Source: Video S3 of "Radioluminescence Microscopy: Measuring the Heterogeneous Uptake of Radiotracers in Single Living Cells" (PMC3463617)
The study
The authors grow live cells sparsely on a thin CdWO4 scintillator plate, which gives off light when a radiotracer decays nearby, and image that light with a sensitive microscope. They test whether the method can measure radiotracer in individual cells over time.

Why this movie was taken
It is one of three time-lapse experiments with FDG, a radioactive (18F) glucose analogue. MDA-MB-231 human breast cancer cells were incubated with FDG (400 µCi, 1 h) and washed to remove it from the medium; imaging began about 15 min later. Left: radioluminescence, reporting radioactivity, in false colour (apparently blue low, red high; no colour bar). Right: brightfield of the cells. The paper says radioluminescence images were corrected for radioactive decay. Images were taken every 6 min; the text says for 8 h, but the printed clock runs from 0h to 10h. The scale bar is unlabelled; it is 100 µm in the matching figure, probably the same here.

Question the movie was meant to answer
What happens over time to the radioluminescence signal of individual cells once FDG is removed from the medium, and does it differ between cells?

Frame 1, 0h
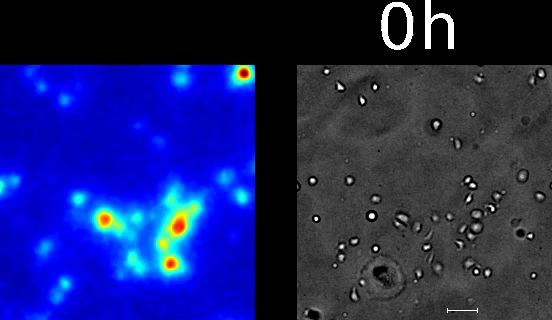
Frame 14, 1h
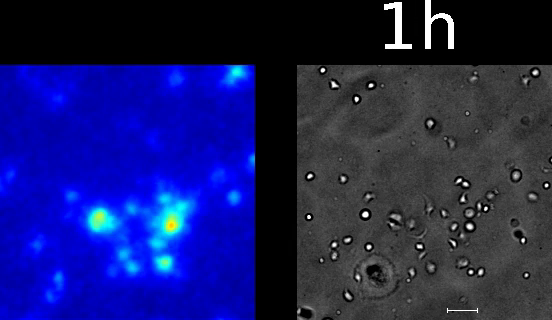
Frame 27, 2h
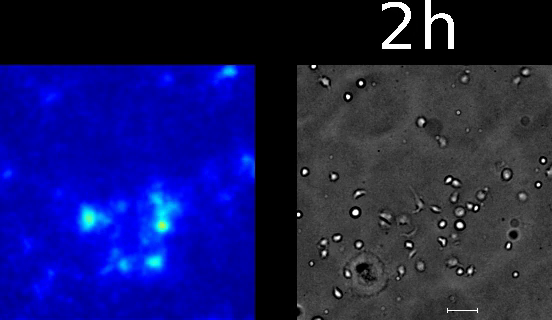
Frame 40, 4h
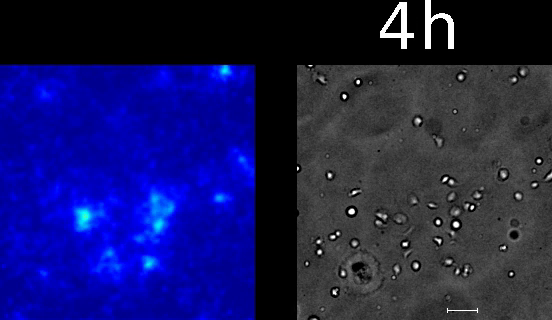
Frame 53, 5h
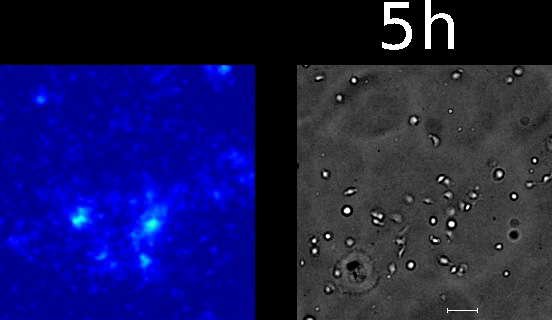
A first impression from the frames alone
Strongly loaded cells lose FDG signal at very different rates, and starting signal does not predict retention. The frames show the edge cell starting among the strongest. It keeps roughly 40% of its signal by about 1.3h and about a fifth by 5h, while the left pair still keeps nearly half. The largest central focus starts above the left pair and ends level with it or below. Uniform decay cannot make fractions diverge. It is established that free FDG leaves through transporters and that FDG-6-phosphate must first be dephosphorylated. The inference is that cells differ in hexokinase-to-phosphatase balance or transport, a property hidden by a single-time uptake image. Fractions read from the display are approximate, and the edge cell lies close to the image border.

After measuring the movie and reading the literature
Cancer cells lose absorbed sugar tracer at different speeds
After a radioactive sugar is washed away, 12 of 12 measured bright spots (cells or small cell groups) fade, but spots of similar starting brightness often keep different shares, which the paper already reports as cell-to-cell differences in tracer loss.

Do cells that begin equally radioactive stay so once FDG is washed out? In this field often not, but the paper already says that efflux differs between cells.

I converted the colours to display intensity, followed foci through the stage drift and subtracted background. The edge cell starts brightest by ROI (212 units) and keeps 0.37 at about 1.3 h and 0.23 at about 5 h. The left focus starts at 180 and keeps 0.65 and 0.45. The largest central focus starts above the left one and ends below it (0.33). Twelve foci do not share one curve. This holds without the edge cell, and for five foci outside the crowded centre. Among pairs with similar starts, 7 of 10 differ at 1.3 h and 6 of 10 at 5 h, falling to 6 of 14 when neighbours are unmixed. Divergence is therefore real but not general.

The claim that starting signal does not predict retention is not established. No correlation appears, yet with 12 foci the interval at 5 h runs from about -0.8 to +0.6.

For edge versus left, most of the gap opens in the first 1.3 h: the edge cell has a large fast part (0.69 of its signal, 1.8 per hour), the left about half at 0.7 per hour. The simplest reading is more free FDG, leaving faster. That is inference. The unmixed fit also allows a faster slow phase in the edge cell, so a phosphatase difference is neither needed nor excluded, and no enzyme, transporter or inhibitor was tested. Geometry also deserves caution: the edge cell sits near the border and rounds slightly in early frames. However, all region sizes agree, and a central cell that rounds more visibly lies in a focus that keeps 0.71. The left focus is two cells and the central one a blend.

Neither other movie is a washout. In Video S2 the four brightest foci decline together until about 4 h, then spread, so the strong early divergence does not repeat there.

The paper reports heterogeneous efflux and uncorrelated fast and slow rates, plots the cells' curves in Fig 3F, and uses this same edge cell as its example in Figs 3C and 4E. A later study also sees FDG leave single cells over 21 minutes. The observation is confirmed and largely already in print; what remains is one unplotted, underpowered comparison.

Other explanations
1) Neighbour overlap and pooled cells as the main cause (about 9%). For: crowded centre; unmixing lowers the share of differing matched pairs from 7/10 to 6/14. Against: five foci outside the crowd still reject a common curve (chi2/dof 9.7-17.3), and the edge-left gap survives unmixing (0.42 vs 0.72).
2) Rounding or lifting off the scintillator (about 8%). For: the edge cell is already rounded with a dark rim, and its outline becomes somewhat rounder in frames 1-8. Against: the bright lower cell of the central blend rounds more visibly by frame 14, yet that focus keeps 0.71. Contact with the plate was not measured.
3) Border clipping of the edge cell (about 5%). For: the cell is 7 px from the top and the radioluminescence fit centre moves from 7.0 to 5.4 by frame 14, more than the brightfield track's 0.4. Against: radii 2 to 12 px agree (0.37-0.39), and other foci diverge without it.
4) Display saturation, floor clipping or decay correction (about 3%). Frame 1 has 8 saturated pixels; later frames clip at the floor. Decay correction is global. A late jump of the left focus (frames 75-79) is transient and unused.

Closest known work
Nearest: PMC3463617 (opened; the source). Same movie and same cell, heterogeneous two-rate efflux. Left over: only matched-start comparison of retained fractions, which is weak.
PMC7340323 (opened, passages): [18F]FDG efflux seen in single cells between two images 21 min apart; no multi-hour per-cell rates in the passages read.
PMC5819797 (opened, passages): single-cell FDG rate constants compared between macrophages and stem cells.
PMC3065808 (opened, passages): pooled MCF-7 pulse-chase; about 10% lost in 5 min, and further efflux without glucose-6-phosphatase expression.
PMC7062696 (opened, passages): single-cell HeLa FDG uptake against cell cycle and dry mass; uptake, not retention.
Listed in search only: PMC11245458, PMC8467898, PMC10585399.

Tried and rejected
Tested and not sufficient to explain the gap: ROI size, local background, frame-1 saturation, neighbour unmixing, three ROI placements, removing the edge cell, and keeping only foci outside the centre. 
Went against stronger wording: matched pairs differ in only 6 of 14 after unmixing; Video S2's four brightest foci decline together until about 4 h; the unmixed fit allows a faster slow phase in the edge cell; the start-retention test has little power. My earlier statements that the edge cell barely moves towards the top, and shows no brightfield change, are narrowed. The fast-slow split of the largest central focus is poorly constrained (0.36-0.85) and unused. Frames after about 60 and the dimmest foci were set aside for noise and floor clipping.

